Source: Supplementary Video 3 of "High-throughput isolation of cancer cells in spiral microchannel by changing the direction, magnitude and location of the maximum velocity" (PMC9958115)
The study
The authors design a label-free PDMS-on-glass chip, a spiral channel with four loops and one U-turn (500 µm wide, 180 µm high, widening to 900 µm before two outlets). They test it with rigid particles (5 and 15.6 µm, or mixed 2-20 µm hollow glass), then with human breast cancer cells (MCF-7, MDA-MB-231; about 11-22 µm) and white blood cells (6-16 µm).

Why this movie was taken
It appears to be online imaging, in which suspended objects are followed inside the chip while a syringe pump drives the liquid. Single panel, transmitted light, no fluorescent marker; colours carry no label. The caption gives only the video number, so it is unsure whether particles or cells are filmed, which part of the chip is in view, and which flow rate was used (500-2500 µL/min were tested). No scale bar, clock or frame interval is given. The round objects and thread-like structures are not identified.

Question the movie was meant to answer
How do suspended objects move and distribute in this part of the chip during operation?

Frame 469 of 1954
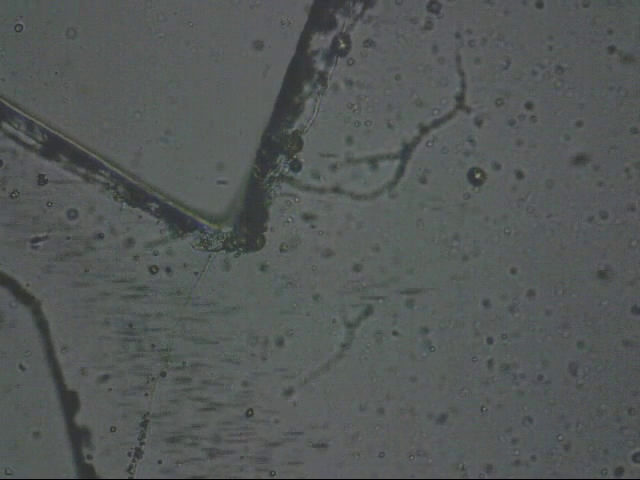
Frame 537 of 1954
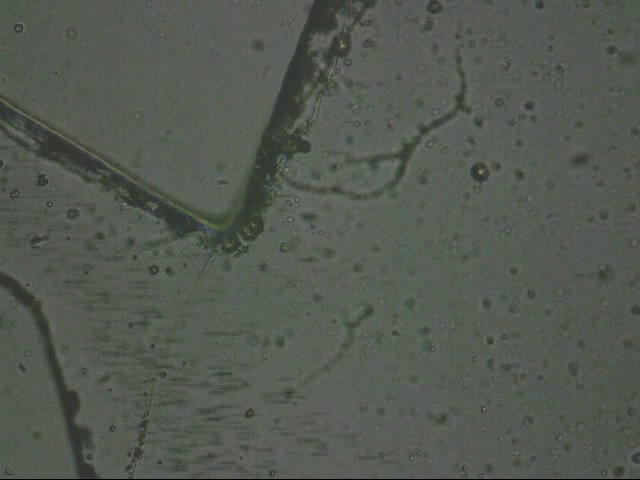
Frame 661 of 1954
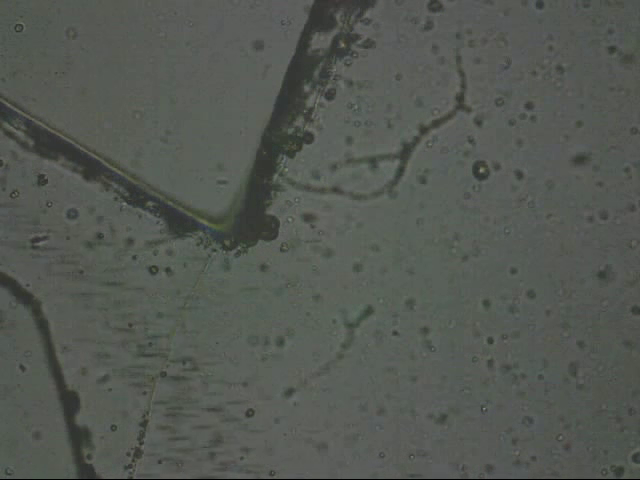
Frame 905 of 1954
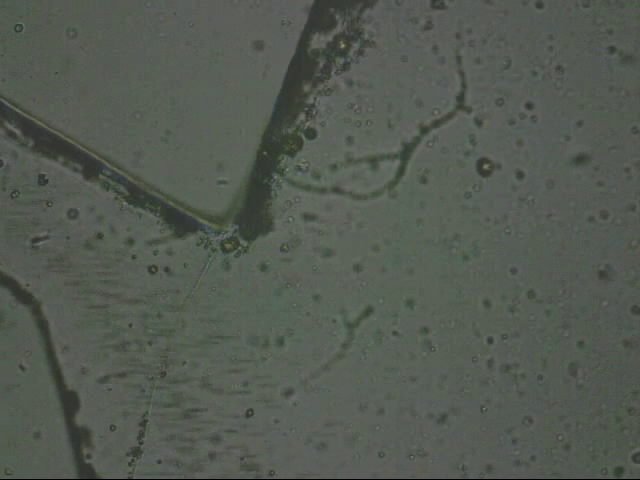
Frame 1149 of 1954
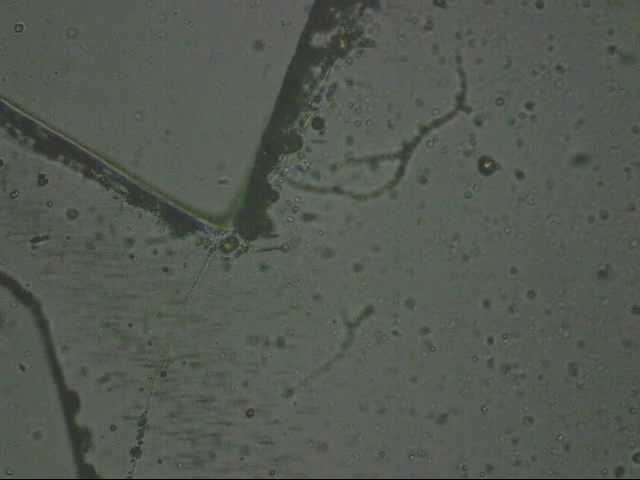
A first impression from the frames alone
Separate attached bodies slip in the same intervals, hinting at hidden flow surges. Seen: against the fixed branched thread, the smooth body and the distant dark wall body both move noticeably between frames 469 and 502, after moving little from 447 to 469. The tip loses part of its base early in the same stretch (note 12). Between 1283 and 1339 both bodies shift again, and the notes place an abrupt tip loss and sliding of a shed lump there (about 1301-1325). The two bodies do not touch, so a collision or local contact failure cannot easily explain both. Inference: brief rises in flow or pressure, from pump steps or an outlet clog clearing, may trigger slips across the fork. If so, part of the tip's capture-and-shed cycle is driven from outside instead of by its own overgrowth. The link rests on two sparsely sampled coincidences, and the dark body also slips at about 1004-1116 with little matching motion of the smooth body.

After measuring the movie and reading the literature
One jolt moved stuck debris across a chip
Two stuck bodies in a cell-sorting chip mostly slipped at different times, but in one instant (frame 1313) separate debris all over the view moved together, pointing to a single brief shared disturbance of unknown cause.

Tests that came out against the claim come first. Of nine smooth-body steps, three lie within one kept frame of a large dark-body step (p=0.06), four with a looser threshold (p=0.24). The correlation of step sizes (r=0.43) disappears without frames 469-501 (r=-0.03). Streaks of passing particles show no surge: over nine slips their thickness changed +1.9 +/- 0.9% and length +0.5 +/- 1.0%, and no period was found. A pressure record and the frames between those kept do not exist, so cause cannot be tested.

The movie shows the expansion before two outlets while flow is raised to 1.7 mL/min. Debris sits on the wedge dividing the outlets, and a smooth round body is stuck alone in the open channel. The first claimed coincidence is real as motion: the dark body jumps about 16 px in 477-489 and the smooth body about 3 px in 481-489, slightly later. Nothing else shows a fork-wide change then: two isolated specks at the right edge stay put. Chance or local causes suffice. Later large slips of each body are unmatched.

The second is different. At 1309-1313 the smooth body moves only 0.7 px and the dark body about 1 px per kept frame, but much else moves too. All five debris zones change. To avoid my own choice of zones I used plain grids: 12 to 22 tiles change at that frame, where shuffled times give at most 7-10 in 95% of runs (0 of 2000 reached the observed count, each of four grids). The difference image shows both wedge walls, the tip, the smooth body and two right-edge specks displaced, while the thread and fixed features are not. Those two specks, 278 px apart, step about 4 and 2.4 px upward, their only step after frame 450. Only 2 of 109 other right-side specks changed, so the event reached loosely held objects. Camera shift and the 60-frame video refresh do not explain it.

So one of two claimed coincidences reflects a shared brief disturbance (about 80%). Whether it was a flow pulse, a knock, or something else is untested; the common upward motion favours flow, the unchanged streaks do not. The tip lump was shed in the same interval, but order cannot be resolved. Regular outside driving of the capture-and-shed cycle is not supported. The paper shows the debris in Fig 11C without comment. Pump instability (PMC7231304) and coupled deposits (PMC6102238) are known; one instance in one movie makes this a modest finding.

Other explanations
1. Independent local slips only: likely (about 75%) for the slips other than 1313, including perhaps 477-489 by chance; under 10% for 1313, given grid and edge-speck results.
2. Shed tip lump hitting neighbours at 1313: about 10% as the whole cause. For: the tip lump is lost in that frame and a long streak passes below the tip. Against: it cannot readily move the smooth body or the two specks at the right edge. It may be a result, not the cause.
3. Mechanical knock to chip or tubing: about 25%. For: would move many loose objects at once. Against: no lasting image shift; all three isolated bodies moved the same way. A knock between kept frames is not excluded. A common shift of about -0.15 px in x at 1313-1317 is within ordinary jitter (SD about 0.2 px).
4. Video coding or focus: <5%. Refresh spikes come every 60 frames (481, 1321), not at 1313; sharpness rose about 4-8% in all boxes at 1313-1317, but the displaced specks stay displaced later. The larger left-wall change at 1325 follows a refresh and is not relied on.
5. More right-branch traffic at 485 and 861 (9.7 against 5.1 +/- 3.2; 5.7 against 3.0 +/- 2.2): weak, about 10%.

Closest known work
Nearest opened: PMC7231304 (keyword passages): stepper-motor vibration makes syringe-pump flow unstable, especially at low rates. Same: a possible outside driver. Differs: no stuck debris or slips.
PMC6102238 (keyword passages): pores at fixed pressure drop influence each other's clog growth. Same: coupling between separate deposits. Differs: slow, by particle redistribution, during growth, not sudden detachment.
PMC9803713 (keyword passages): discontinuous clogs in tapered parallel channels at constant pressure. Differs: whole-channel clogs, no simultaneous slips.
PMC4980593 (abstract only): particle deposits and streamers; no slip timing.
Left as new: one recorded instant in which separate debris across an inertial-chip fork moved together. The literature search was small (5 searches).

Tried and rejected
My first reading (no shared trigger) was changed after the neutral-grid and edge-speck tests. Pairwise zone correlation: only adjacent zones correlate. Period search: none. Streak slope: z=4.1 at 477 only, not at other slips. Unlocalised change maps looked more synchronous because of their 8-sample window; replaced by localised steps. Dark-body track discarded after about 1350. Not possible here: pressure record, frames between the kept ones, a control movie, and proof that the tip loss followed and did not start the event.

